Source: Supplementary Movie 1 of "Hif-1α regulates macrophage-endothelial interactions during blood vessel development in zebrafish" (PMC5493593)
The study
The authors make hif-1α mutant zebrafish and, separately, kill macrophages with a drug-activated enzyme (nitroreductase, NTR, plus metronidazole), then image living embryos to test what Hif-1α and macrophages do in trunk blood vessel development and repair.

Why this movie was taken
It is the control for the macrophage-ablation experiment. The embryo is Tg(kdrl:EGFP);Tg(mpeg:NTR-mCherry), in normoxia, given the solvent DMSO instead of metronidazole. Green is endothelial cells (vessels); red is macrophages carrying NTR-mCherry. Single panel, lateral view of the trunk, including the dorsal longitudinal anastomotic vessel (DLAV, along the top) and the intersegmental vessels running up to it. A white arrowhead added by the authors marks a macrophage. Each frame is a maximal intensity projection of a confocal stack. Filming starts at 30 h post fertilization; the methods give one stack every 30 min for up to about 16 h. The file repeats frames; no clock or scale bar is evident in the frames supplied.

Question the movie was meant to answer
How do the DLAV and the macrophages behave over time in an embryo whose macrophages are not ablated?

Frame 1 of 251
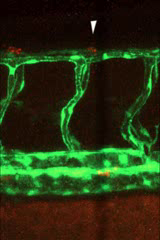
The trunk's first circulatory loop is already laid out, and a few macrophages are sitting on it. Endothelial cells, marked by kdrl:EGFP, line the dorsal aorta and, beneath it, the posterior cardinal vein. Intersegmental vessels climb between the somites, and their tips have joined into a continuous DLAV. A fainter endothelial line runs just dorsal to the bright one, probably the DLAV of the other side: in zebrafish the DLAV starts as a left–right pair that later cross-connects into a plexus (PMC8977097). Paired outlines along several intersegmental vessels suggest that lumens are open or opening, although the projection also overlays left and right vessels. The finer branches at the base of one vessel could be venous secondary sprouts, which leave the vein from about 30–32 h (PMC6737902), or its partner from the other side.

NTR-mCherry marks one macrophage on the DLAV near an intersegmental junction (arrowhead), another farther along the DLAV, and a third at the aorta–vein boundary, possibly only overlapping it in projection. In other work, macrophages associate with and support sprouting and joining vessels (PMC6028026). Here NTR has no metronidazole to convert into a toxin, so these cells should survive. The movie therefore shows how the DLAV develops with its macrophages present; one frame cannot show whether these contacts are lasting or functional.

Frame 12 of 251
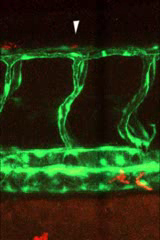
The macrophages patrol while the vessel network they move over holds together. Measured against the vessels, the marked macrophage has crawled along the DLAV by roughly a fifth of an intersegmental spacing, to the other side of the nearby junction, and flattened along the roof of the vessel. The other DLAV macrophage barely moved but rearranged its outline. Near the posterior cardinal vein, two macrophages now extend branched arms, as surveying phagocytes do, and another has appeared over the yolk. One vein-associated cell could be the earlier macrophage from the aorta–vein boundary, but the sampling is too sparse to trace it.

The DLAV stays continuous, so the marked cell's contact looks transient and shows no sign of repair. At one junction with the DLAV, the bright endothelial body has given way to paired walls, with a bright swelling lower down; the endothelial cell body probably shifted and the lumen opened. The faint process beside the central vessel's base has shrunk or left the imaged depth.

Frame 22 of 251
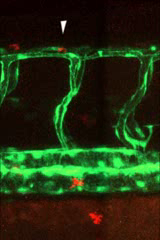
The macrophages keep patrolling, at very different speeds depending on where they are. The marked cell creeps on along the DLAV, away from the central intersegmental junction, by about an eighth of an intersegmental spacing, and now overlaps the vessel wall. The second DLAV cell has compacted and moved toward it by a similar distance. The endothelium beneath stays unbroken, so the earlier note's "transient" contact is better read as one that slides along the vessel.

Elsewhere the macrophages rearrange more. The two branched cells by the vein are gone from their positions, and one compact, short-armed cell lies over half a spacing away. It could be one of them or a newcomer; the jump happens in a single acquisition step, so identity is uncertain. A macrophage over the yolk now lies about four-fifths of a spacing from the earlier one, again the same fast cell or a different one, and faint mCherry between two intersegmental vessels may be a macrophage entering the imaged depth.

At the base of the far intersegmental vessel, an endothelial branch now ends in a T of fine processes. These are probably filopodia, suggesting that local sprouting continues while the main network holds.

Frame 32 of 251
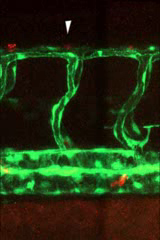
The macrophages keep redistributing along an unbroken vessel network, and the marked one has reversed. It has crawled about a tenth of an intersegmental spacing back toward the central junction and now lies just above the DLAV with much weaker NTR-mCherry. It has probably moved deeper or thinned, as its neighbour stays bright. Another faint macrophage has appeared on the DLAV by the far junction, so visits recur without any break to repair.

The vein-associated macrophage now lies over half a spacing away, elongated with its tip at the aorta–vein boundary, as expected of a fast-migrating cell if it is the same one. The yolk cell has left the view. The mid-somite signal has gone, while a small macrophage signal abuts a faint endothelial process at the central vessel's base.

Beside the far vessel, the T's arm and a process on the opposite side have lengthened at the same level. This could be venous sprouts spreading along the horizontal myoseptum, rather than exploratory filopodia alone.

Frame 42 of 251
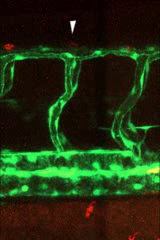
The macrophages keep surveying without settling, and the endothelium meanwhile remodels at the base of the far vessel. The marked macrophage continues back along its path. Corrected for a small tissue shift, it has crossed the central junction by about a tenth of an intersegmental spacing, still faint and just above an unbroken DLAV. Its two DLAV neighbours hardly moved, so roof macrophages remain the slower ones.

The vein-associated macrophage has left its spot. One cell now lies over the yolk and another at the aorta–vein boundary beyond the far vessel; either could be it, since all this happens in one acquisition step. The small macrophage signal at the central vessel's base has gone, while the endothelial process there persists, so that contact was probably brief or only overlap.

Beside the far vessel, the T's arm now appears continuous with the nearby endothelial body, its stalk has thinned, and the opposite process has lengthened. This favours sprouts spreading along the myoseptum, and perhaps joining, although the projection cannot prove fusion.

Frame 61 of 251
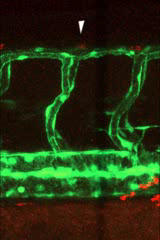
The macrophages gather along the posterior cardinal vein while those on the roof keep moving, with no vessel break to attract them. In one acquisition step the yolk cell and the aorta–vein signal disappear, and elongated, clustered macrophages appear along the vein's lower half and floor beyond the far vessel. They could include those cells or be newcomers; this may be ordinary traffic along the vein.

Corrected for tissue shift, the marked cell advances about a sixth of an intersegmental spacing toward the far junction, still faint. The neighbour there moves about as far, onto that junction, and shows a larger area at similar brightness. These are steady crawls compared with the jumps of half a spacing or more near the vein.

The thin endothelial strand that already crosses the aorta below the central vessel's base persists. Beside the far vessel, the strand from the sprout's base thickens toward the vein. This fits secondary venous sprouting there, though depth is uncertain. The opposite myoseptal process has forked rather than lengthened, so it is still exploratory. The DLAV stays continuous.

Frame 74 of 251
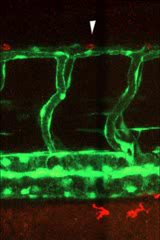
The endothelium pushes its second round of sprouting forward while macrophages pass through rather than settle. Beside the far vessel, the opposite myoseptal process more than doubles in length, mostly in the first acquisition step, and a similar process enters at the same level from the neighbouring somite. My "exploratory" reading after its forking was therefore too cautious: these look like sprouts guided along the myoseptum, probably venous and perhaps parachordal lymphangioblasts, which in zebrafish leave the vein from about 32–36 h (PMC8205915). At their base, the endothelial body enlarges around a small gap, and its stalk toward the vein firms up. That gap was already there between two strands, so this is more likely neighbouring strands joining than a new loop.

The gathering along the vein proves brief. It gives way to one macrophage at the aorta–vein boundary, then to two branched cells over the yolk, whose identities are uncertain. The marked macrophage advances nearly a fifth of a spacing, almost all in the first step, then slows over an endothelial body on the still-continuous DLAV. Its brighter NTR-mCherry fits a cell that is alive and back in focus.

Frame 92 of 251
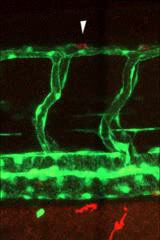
The endothelium keeps extending along the myoseptum, and a kdrl:EGFP-positive cell leaves the vein. Beside the far vessel, the bright myoseptal strand now reaches the vessel in projection, and the opposite process lengthens slightly at most. The process from the neighbouring somite grows by about a fifth of an intersegmental spacing, spread over both acquisition steps. The small gap in the endothelial body at the sprout's base has closed, leaving a solid stalk to the vein.

On the vein floor, an EGFP-bright cell first lies beside a newly arrived macrophage. It is probably the round cell seen in the vein since frame 42, having moved about a quarter of a spacing. One step later a compact EGFP-positive cell sits over the yolk and that macrophage has gone. It could be a venous cell migrating ventrally, as subintestinal vessel precursors do, or a blood progenitor, since cells leaving the aortic floor also carry kdrl:EGFP and crawl in an amoeboid way (PMC6105311). It carries no visible mCherry, so engulfment is not supported. The other macrophages regroup over the yolk, stretched as if crawling.

The marked macrophage backs up a tenth of a spacing, then returns about half of the way, over a DLAV that stays continuous.

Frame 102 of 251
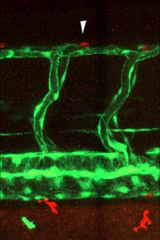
The sprouts keep advancing along the myoseptum, and the EGFP-positive cell over the yolk proves to be actively migrating. In one acquisition step, the process from the neighbouring somite grows by about a sixth of an intersegmental spacing and nearly reaches the central vessel in projection. The process coming the other way, from the far vessel, gains only a faint, thin tip. This uneven advance fits separate sprouts following a shared path.

The EGFP-positive cell stretches from compact to elongated and moves about a fifth of a spacing farther over the yolk. Crawling weakens the idea of passive debris and favours a migrating venous-derived cell or a blood progenitor.

Macrophages also redistribute: one now touches the vein floor, trailing over the yolk about half a spacing from the earlier stretched cell, and another is branched, but their identities are uncertain. The marked macrophage flattens and barely advances. Beyond the central junction a macrophage returns to view on the DLAV, probably the earlier neighbour, as it lies close to where that cell was last seen. The vessel beneath stays continuous, so this still looks like patrol.

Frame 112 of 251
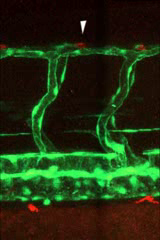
The far vessel's venous base remodels abruptly while the macrophages keep moving near the vein. In one acquisition step, the solid endothelial stalk from the sprout's base to the vein gives way to a perforated meshwork, and the strand beside it looks clearer and arched. This probably means the connection is hollowing into a lumen or rearranging its junctions, though breakdown of the stalk is also possible. A bright EGFP fleck inside the vessel and others in the vein could be material carried in flow, but one time point cannot show flow.

The EGFP-positive cell has gone from the yolk, and a round one now sits at the vein floor beside a compact macrophage. It may be the same cell returning or another leaving, so steady ventral migration is no longer assured. The second yolk macrophage is gone, and a stretched one lies under the vein.

The neighbouring somite's process now all but meets the central vessel in projection; the opposite one stalls. The marked macrophage holds its place on the continuous DLAV once tissue shift is allowed for.

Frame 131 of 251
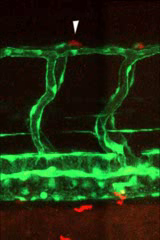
A macrophage reaches EGFP-bright cells of the posterior cardinal vein while the venous connection beside them reorganises. In one acquisition step, two kdrl:EGFP-positive bodies that had kept their places below the far vessel, one in mid-vein and one at the roof, enlarge and join in projection into a broad, irregular shape. Their fixed positions suggest resident endothelial cells of the vein wall rather than cells in the lumen. A macrophage straddling the vein floor abuts this shape, and a small patch carries both reporters. This could be contact, uptake of endothelial material or simple overlap in projection. The round EGFP-positive cell beneath the floor now appears within the vein's outline, if it is the same cell. That favours a cell entering the vein, perhaps a blood progenitor, over steady ventral migration.

The meshwork at the far vessel's base resolves into a small loop with paired strands reaching the vein, so junction or lumen remodelling now looks likelier than breakdown. The flecks have gone, as transient material would.

Two macrophages occupy new positions over the yolk. The marked one broadens and backs up slightly toward the central junction. Its neighbour beyond that junction, already at the edge, leaves the view, and the DLAV stays continuous. The myoseptal sprouts hardly advance.

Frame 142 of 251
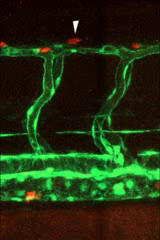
The EGFP-bright cells in the posterior cardinal vein outlast their encounter with the macrophage, so wholesale engulfment now looks unlikely. In the first acquisition step the macrophage leaves, and the irregular shape resolves into a large body in mid-vein and a small one at the roof, both rounded up and still there one step later. They lie where two bodies lay before the encounter, so a bridge between two resident cells has probably retracted; division is not needed. A macrophage then settles on the vein floor near the central vessel, carrying both reporters: perhaps ingested endothelial material, perhaps overlap. The yolk macrophages leave the view.

At the far vessel's base, the endothelial loop fills into a solid stalk, then a thick body with small gaps while the side strand fades, so the venous connection is still unsettled. The opposite myoseptal sprout's tip thickens and advances slightly.

On the roof, a macrophage arrives at the central junction, and another re-enters view farther along. The marked one barely moves but sits slightly off the vessel. A small endothelial loop opens on the DLAV near the far junction. It could be the first cross-connection with the DLAV of the other side, though a lumen or a gap between overlapping vessels would look similar here.

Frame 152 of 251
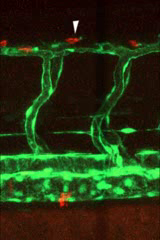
The cell in the myoseptal sprout beyond the far vessel draws its bulk together, while the venous connection below lengthens. In one acquisition step, the bright strand becomes a thin thread carrying a compact, spindle-shaped EGFP-bright body; the cell may be rounding for division or sliding its soma along a retained process. The opposite tip hardly advances.

At the far vessel's base, the thick endothelial body stretches toward the vein beside several slender strands, and the link toward the aorta's roof looks thinner. This fits a venous sprout tapping an intersegmental vessel, which turns about half of them into veins in zebrafish (PMC8205915).

Within the vein, the large mid-vein body shrinks but keeps its place, as does the one at the roof, and a new EGFP-bright body appears about a fifth of a spacing away: an arriving cell, a division or a rearrangement. The floor macrophage, if the same cell, moves about half a spacing and loses most of its double signal, favouring overlap over ingestion.

The macrophage at the central junction moves off by about a quarter of a spacing and flattens. The marked one stays, with an EGFP fleck beside it. The DLAV remains continuous and its small loop persists.

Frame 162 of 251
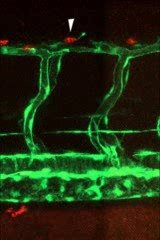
The roof endothelium starts to bud beside the marked macrophage, and the myoseptal cell spreads out again. The macrophage stays put, but its EGFP fleck becomes a thin, knob-tipped process pointing dorsally: a sprout it contacts or an endothelial fragment. A second fine process leaves the small DLAV loop near the far junction, pointing toward the first. The DLAV stays continuous.

In the same acquisition step, the spindle-shaped body beyond the far vessel flattens back into a thicker, even strand that crosses the vessel in projection. This brief rounding could be a division with daughters stretching along the path, or a soma sliding; no two bodies are resolved. The opposite tip gains only slightly.

In the vein, the body that appeared last step becomes branched, with a loop reaching the roof and an arm reaching the floor, while the two resident bodies keep their places. That favours an adherent, probably endothelial cell, on the side wall or bridging the lumen, over a free blood progenitor. The venous connection above it opens into small loops and remains unsettled.

The floor macrophage leaves, and one without EGFP appears over the yolk about 0.6 of a spacing away; if the same cell, this again favours overlap.

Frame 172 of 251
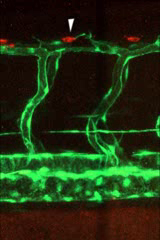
The roof endothelium begins a burst of dorsal sprouting beside the marked macrophage. In one acquisition step, the knob-tipped process lengthens away from it until it meets or nearly meets the branched process rising from the DLAV loop near the far junction, which has also grown; finer ones appear at the central junction and beyond the far vessel. This favours a living sprout over the fragment I suggested, and probably begins the cross-linking of left and right DLAV into a plexus. In the study's dorsal-view movie of a wild-type embryo, such sprouts cross between the two DLAVs, where macrophages lie. Here the macrophage holds its place on the tissue, touching the sprout's base in projection. In other work macrophages support joining vessels (PMC6028026), but no such role is shown here.

In the vein, the branched EGFP-bright cell loses its loop and arms, leaving separate bodies near roof and floor, so its anchoring was brief; it may have retracted, divided or moved in depth. The far vessel's basal loops open into slender strands, and the central vessel's thick wall thins around a clearer lumen.

The yolk macrophage leaves. One on the DLAV moves about a fifth of a spacing away from the central junction and loses its EGFP overlap, while the far-junction macrophage flattens. The DLAV remains continuous.

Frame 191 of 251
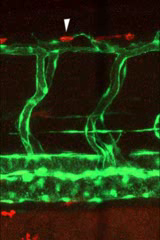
The roof endothelium links its new sprouts into an arch above the DLAV, with a macrophage at each foot. In one acquisition step, the process beside the marked macrophage and the branched one rising from the DLAV loop near the far junction become smoothly continuous in projection. This fits anastomosis, perhaps a left–right bridge of the forming DLAV plexus, though neither a shared lumen nor the depth of each foot is shown. Allowing for tissue shift, the marked macrophage holds its place; the far-junction macrophage keeps its body in place but throws a thin arm about 0.4 of a spacing to the arch's other foot. That fits the support of vessel joining by macrophages described elsewhere (PMC6028026), but could be ordinary probing.

Mid-somite, a fainter endothelial process lengthens toward the central vessel, where a dim, probably deep macrophage appears. The neighbouring somite's myoseptal process breaks down to a short faint segment, so its near-contact did not last, unless it moved out of depth. At the central vessel's base, a fine strand now spans from its wall to the aorta. In the vein, bright endothelial extensions flatten or withdraw, while macrophages reappear on its floor and over the yolk.

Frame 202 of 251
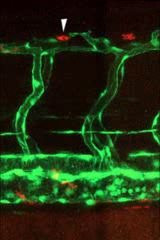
The EGFP-positive cells in the posterior cardinal vein include mobile ones. In the second acquisition step, a cluster and an evenly spaced row of similar round bodies appear below the far vessel. The regular row is probably one cell or a few, moving through the vein and caught in successive slices of the stack, rather than many cells. This revives a blood progenitor or detached endothelial cell as an explanation for some vein bodies, alongside the resident ones.

The roof arch survives without its second macrophage: the far-junction cell withdraws its arm and rounds up in the first step, yet the arch stays, still rooted on the small loop that has been open on the DLAV since frame 142. Continued bridging is thus not needed, though an earlier role remains possible. The marked macrophage compacts but holds its place over the intact DLAV.

The neighbouring myoseptal process again reaches the central vessel in projection, so my suggestion that its contact was lost now looks more like a depth change or brief retraction. Macrophages briefly gather on the vein floor, then others appear in the vein nearer the central vessel.

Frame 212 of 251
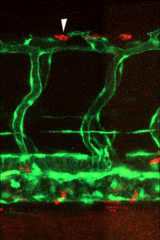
A macrophage returns to the roof arch as the EGFP-positive row vanishes from the vein. In one acquisition step, NTR-mCherry appears along the arch's foot nearer the far junction, while the marked and far-junction macrophages hold their places once tissue shift is allowed for. This is therefore probably a third cell, from another depth or along the roof, revisiting a site of recent sprouting. The arch looks finer and more meshed, suggesting its junctions are still rearranging, and the DLAV stays continuous.

The loss of the evenly spaced bodies supports a moving cell caught in successive slices. A bright two-lobed body now lies in the vein below the central vessel: perhaps a dividing cell, or two cells overlapping.

Macrophages along the vein are again redistributed, with cells on its floor and one at the aorta–vein boundary. The far vessel's myoseptal process gains roughly a tenth of a spacing as a faint tip, while the strand on its other side thins almost to a gap. A new small ring at the venous base shows that connection still remodelling.

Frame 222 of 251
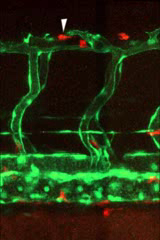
Macrophages spread from the vein up to the vessels' venous roots, while the roof arch consolidates. In one acquisition step, elongated NTR-mCherry signals appear along the far vessel's remodelling base, near the central vessel's base and where the next vessel meets the myoseptum. The last could be the earlier aorta–vein boundary cell, but identity is unproven. These look like brief inspections of sprouting sites, not yet evidence of help.

On the roof, the third macrophage probably leaves the arch's foot and rounds up between arch and DLAV, about a sixth of an intersegmental spacing toward the marked cell, which barely moves. The arch thickens at that foot without it, suggesting endothelial cells are joining or rearranging. The DLAV stays continuous.

The myoseptal process from the neighbouring somite now extends a faint tip past the central vessel, roughly halving its gap to the opposing sprout. In the vein, the two-lobed body gives way to a loose row of round EGFP-positive bodies: again perhaps moving cells sampled repeatedly, though several separate cells remain possible.

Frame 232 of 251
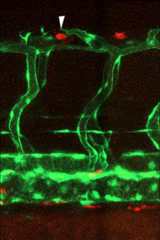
The macrophages leave the vessels' roots as quickly as they came, so last step's visits were indeed brief. In one acquisition step, NTR-mCherry vanishes from the central vessel's base and the next vessel's myoseptal crossing. A signal at the aorta–vein boundary below the far vessel could be the cell from its base, moved ventrally, while stretched macrophages lie along the vein floor, as crawling cells would. The far vessel's basal ring opens into slender strands without one beside it.

On the roof, the marked macrophage rounds up but holds its place on the tissue. The cell under the arch is lost or reduced to a dim signal beside it, probably deeper. The endothelium keeps sprouting: a process near the central junction forks, another rises beside it, and a branch beyond the far junction closes into a ring, over a continuous DLAV.

The facing myoseptal tips both fade back, widening their gap, so last step's approach was probably filopodial probing. The vein's round bodies again disperse, favouring moving cells.

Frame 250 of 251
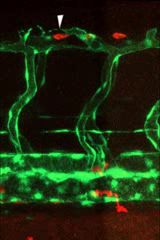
Macrophages are still actively probing the vessels as filming nears its end. In one acquisition step, one cell stretches from the yolk side across the vein floor in projection, its long bent arm ending on an EGFP-bright body where both reporters overlap. This could be contact with or sampling of that cell, or the arm may pass beside the vein. The macrophage below the far vessel, if the same cell, enlarges and reaches back up to the slender venous strands, so its interest there outlasts the brief visit I described.

On the roof, mCherry reappears on the arch's foot, perhaps the third cell returning. The marked macrophage elongates but holds its place. The arch and sprouts near the central junction look thinner and beaded, suggesting remodelling or partial retraction, while a fine new process rises from the aorta–vein boundary.

With macrophages still present and mobile, the DLAV remains continuous; whether it needs them requires the ablated embryos.

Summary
Endothelial cells keep this trunk circuit continuous and keep adding to it while macrophages patrol it. The file holds 25 stacks, about ten frames each, so times assume 30 min per stack. At 30 hpf (frame 1), the intersegmental vessels already join a continuous DLAV, probably seen with its partner from the other side. By about 32.5 hpf (frame 61), macrophages crowd the posterior cardinal vein and then disperse. Second-wave sprouts extend along the probable horizontal myoseptum, conspicuously by about 36 hpf (frame 131), and the far vessel's venous base repeatedly switches between stalk, loops and strands. A small loop opens on the DLAV by about 37 hpf (frame 142) and persists to the end. From about 38 hpf (frames 162–172), the roof sprouts dorsally. By 39 hpf (frame 191), an apparent arch links two sprouts, and it persists to about 42 hpf (frame 250). This is probably the DLAV pair starting to cross-link into a plexus, as it does in zebrafish (PMC8977097). Ventral macrophages relocate between stacks, whereas the marked one ends only about a fifth of an intersegmental spacing from its start, relative to the central vessel. Elongation, rounding and arm extension show living cells surveying endothelium; any help with building it remains a guess.

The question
The movie answers the descriptive question clearly for the DLAV and partly for the macrophages. The DLAV stays continuous in every stack (frames 1, 61, 131, 191 and 250 show it) and gains a loop, sprouts and an arch without a visible break. Macrophages survive in DMSO: the marked cell is present throughout, crawls early (1–92), then mostly holds its place beside the sprouting roof (112–250), while others redistribute along the vein and yolk (61, 131, 250). In the study's companion movie of a macrophage-ablated embryo, macrophages are nearly absent and the paired DLAVs persist, but no comparable arch or dorsal sprouts form over a similar period. That points to a need for macrophages in plexus formation rather than in keeping the DLAV intact, though it is one embryo against one. Half-hour sampling and projection leave many identities and true contacts unresolved, and this control says nothing about Hif-1α.

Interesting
First, an endothelial arch forms between sprouts with macrophages at both feet (191), and outlasts one withdrawal (202). It could bridge left and right DLAV: in the study's dorsal-view movie of a wild-type embryo, sprouts cross between the two vessels where macrophages lie. Macrophages might guide fusion or merely visit. I am fairly sure of the arch, less sure that it crosses the midline, unsure of the role. Minute-scale imaging with a junction marker, viewed dorsally, plus ablating the adjacent macrophage before or after linkage, would test it.

Second, the far vessel's venous connection fills, opens and thins repeatedly (112–232). It could be a venous sprout competing to convert an intersegmental vessel into a vein. Remodelling is clear; conversion is a guess. Erythrocyte tracking and venous and lymphatic reporters would test it.

Third, two kinds of EGFP-positive body share the vein. Some hold their places for hours (42–172), probably endothelial cells of the wall; others appear in rows, vanish or crawl over the yolk (92–102, 202–232). The mobile ones could be blood progenitors, since cells leaving the aortic floor carry kdrl:EGFP and crawl (PMC6105311), or detached endothelium. Some bodies overlap with macrophages (131, 250), but uptake is uncertain, because double signal sometimes vanished. Fast single-plane imaging, photoconversion of single cells and a phagosome reporter would separate these.

